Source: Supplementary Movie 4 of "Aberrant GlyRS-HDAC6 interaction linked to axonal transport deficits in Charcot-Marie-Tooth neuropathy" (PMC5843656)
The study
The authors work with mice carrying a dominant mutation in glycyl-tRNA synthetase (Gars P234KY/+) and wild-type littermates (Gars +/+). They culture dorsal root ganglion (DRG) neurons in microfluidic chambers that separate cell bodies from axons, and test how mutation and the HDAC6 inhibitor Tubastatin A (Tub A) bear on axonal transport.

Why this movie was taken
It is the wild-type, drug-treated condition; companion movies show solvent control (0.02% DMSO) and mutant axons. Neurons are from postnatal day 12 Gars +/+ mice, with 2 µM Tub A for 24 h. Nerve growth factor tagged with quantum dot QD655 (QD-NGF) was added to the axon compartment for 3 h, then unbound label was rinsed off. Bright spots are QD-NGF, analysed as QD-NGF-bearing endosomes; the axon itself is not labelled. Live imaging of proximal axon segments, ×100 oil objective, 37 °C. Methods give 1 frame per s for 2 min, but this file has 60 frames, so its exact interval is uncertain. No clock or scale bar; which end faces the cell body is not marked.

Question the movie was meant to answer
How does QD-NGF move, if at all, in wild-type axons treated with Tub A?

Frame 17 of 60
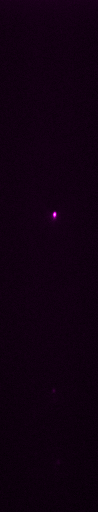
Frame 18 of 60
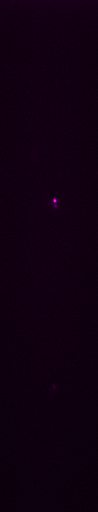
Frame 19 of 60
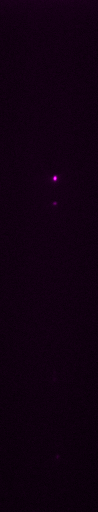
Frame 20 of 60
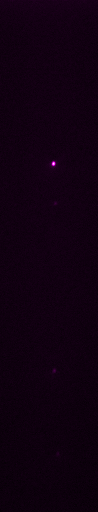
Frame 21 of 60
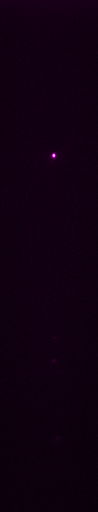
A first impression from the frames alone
A shared slow zone: successive NGF endosomes slow, stall or reverse in one stretch of axon, and several speed up beyond it. Seen in frames: the companion stalls at the near edge of this stretch (19-20, still close by at 23). The bright carrier takes two of its shorter steps at the far part (20-22), then surges. The companion passes the same place with a short step, then a long one (27-29). Later cargo bunches there (38-48), one endosome holds near the edge (48-51), one moves backward, and one is held there at 60. The offset carrier and the later front carrier both move faster once past it. The notes treated each pause as local to one cargo, but the positions overlap across at least four carriers over some 40 frames. Inference: a fixed feature may hinder transport and sort cargo, such as microtubule ends, a varicosity, a parked mitochondrion or a microtubule-associated protein patch. Against a simple block: cargo still crosses, and the bright carrier also takes short steps elsewhere (23-27).

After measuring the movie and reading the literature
NGF carriers may share one slow axon stretch
In one nerve fibre (or tight bundle of fibres), six of six nerve-growth-factor carriers ran slower in the same ten-micrometre stretch, but so few carriers were filmed, and they pause in so many places, that chance remains about as likely as a fixed obstacle.

What cannot be tested comes first: only the cargo is labelled and each movie shows a different axon, so no cause can be identified and this site cannot be filmed again.

Nerve growth factor rides in endosomes from axon tips to the cell body, alternating runs and pauses. The first reader proposed that one stretch of this wild-type, Tub A-treated axon slows successive cargoes.

The slowing is seen. I detected spots and linked tracks by hand. Six of six cargoes entering y=145-210, about 11 um, are slower there than before. Four have an unambiguous exit; all four are faster afterwards, though only two exceed their earlier speed. The companion goes 13.5, 4.6, 17.6 px per frame, the bright carrier 19.8, 13.8, 15.6. Cargo C is slow everywhere and barely changes. One endosome moves backward, 163 to 177, frames 46-52. The companion's stall and its later short step were at different places, contrary to the note.

Much counts against a special stretch. Pauses occur all along the axon and two other stretches are as slow. Shared pause points are exactly as common as in shuffled tracks (8 against 8.4). In 12% of shuffles some window of this size slows every crossing cargo. Corrected for searching, p is 0.06, or 0.15 with the other linking at a frame-53 crossing. Early and late speed profiles do not correlate along the whole axon.

One held-out test favours it: the slowest stretch of the two early cargoes alone is 144-210, and the four later ones are slow there (p about 0.01). The reverse test fails (p=0.74) or passes (p=0.017) depending on that same crossing. The later four also travel close together, so they may not be independent. Power is low: a planted twofold slowing is found 16 times in 40.

Shared timing, neighbours and a lateral bend showed no clear effect. The offset carrier may lie in an adjacent axon, since grooves hold several. The wild-type solvent movie showed no significant zone; four other movies were viewed but not tested.

Fig. 4b plots this movie, but in what I read position is not analysed, and velocity was taken from each track's fastest part. Stretches that slow signalling endosomes are known at nodes of Ranvier, and site-linked pausing in worm axons. If real, this adds one cultured axon to a known kind.

Verdict: slowing seen in 6 of 6 cargoes in one movie; a fixed feature is possible but not separable from scattered pausing. Many more cargoes in one axon, with microtubule ends and organelles co-imaged, would decide.

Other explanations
(1) A fixed local feature of about 8-11 um slowing retrograde cargo (microtubule ends, caliber change, parked organelle): about 37%. FOR: 6 of 6 cargoes; early-to-late split test p about 0.01. AGAINST: reverse split depends on identity at one crossing (p=0.74 or 0.017); corrected p 0.06-0.15; no single stop point inside (203, 191, 166-177, 157-160). The decisive test, co-imaging structure or filming more cargo in this axon, cannot be run: only QD is labelled.
(2) Cargo-cargo interference among D, E, C, F at f42-54: about 8%, perhaps as contributor; it would also make C-F non-independent and weaken the split test. FOR: 47-88% of their in-zone detections have another cargo within 3 um. AGAINST: little speed difference with or without neighbour (zone 5.8 vs 6.7, outside 10.8 vs 11.9 px/frame); B mostly alone.
(3) Shared timing: about 2%. Co-variation p=0.30.
(4) Optical or tracking artefact: about 1%. Bright spot's lateral path shifts about 1 px in the zone and brightness varies smoothly. z-tilt cannot be excluded directly.
Caveat: E runs at x=56-57, the others at 53-54; a groove can hold several axons (Supp. Fig. 5), so six cargoes may not all be in one axon.

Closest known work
Nearest: PMC11544082 (opened, keyword passages): signalling endosomes in mouse motor axons in vivo slow and pause more at nodes of Ranvier and speed up proximally. Same: a short stretch slows successive retrograde signalling endosomes, then faster. Differs: myelinated, in vivo; DRG axons a few days in culture should not have nodes (established knowledge).
PMC7873188 (opened, keyword passages): worm synaptic vesicle precursors pause at and pass through the same kymograph positions, assigned to microtubule ends; retrograde pause probability 0.24. Same: site-linked pausing with passage. Differs: cargo, species; they required at least 10 traverses and 5 pauses per site, against 6 cargoes here.
PMC9008462 (opened, keyword passages): QD-BDNF in DRG microfluidic axons: active runs with pauses, two temporary reversals, paired cargo; cites NGF endosome pauses attributed to local axonal structures. No shared-site test in passages read.
PMC4735336 (opened, keyword passages): stop-and-go NGF in DRG axons. PMC4674899 (opened, keyword passages): light-induced tethering, a different phenomenon. PMC10645962 (not opened, abstract): cargo traffic jams.
Left as new, if real: only that such a stretch exists in one Tub A-treated WT cultured DRG axon.

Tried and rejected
Duplicate/spliced frames: none. Static label at the slow site: no stationary spot in the 60-frame median there; the constant spots at 423 and 357 are paused cargo that later moves. Shared timing: p=0.30. Neighbour slowing: no clear effect. Lateral bend or brightness loss: none seen. Fine-scale shared pause points: not above chance. Movie 3: not significant. Single-cargo dependence: the best stretch stays close (132-206), p 0.03-0.20. Early/late split: passes one way, linking-dependent the other; whole-axon profile does not correlate.

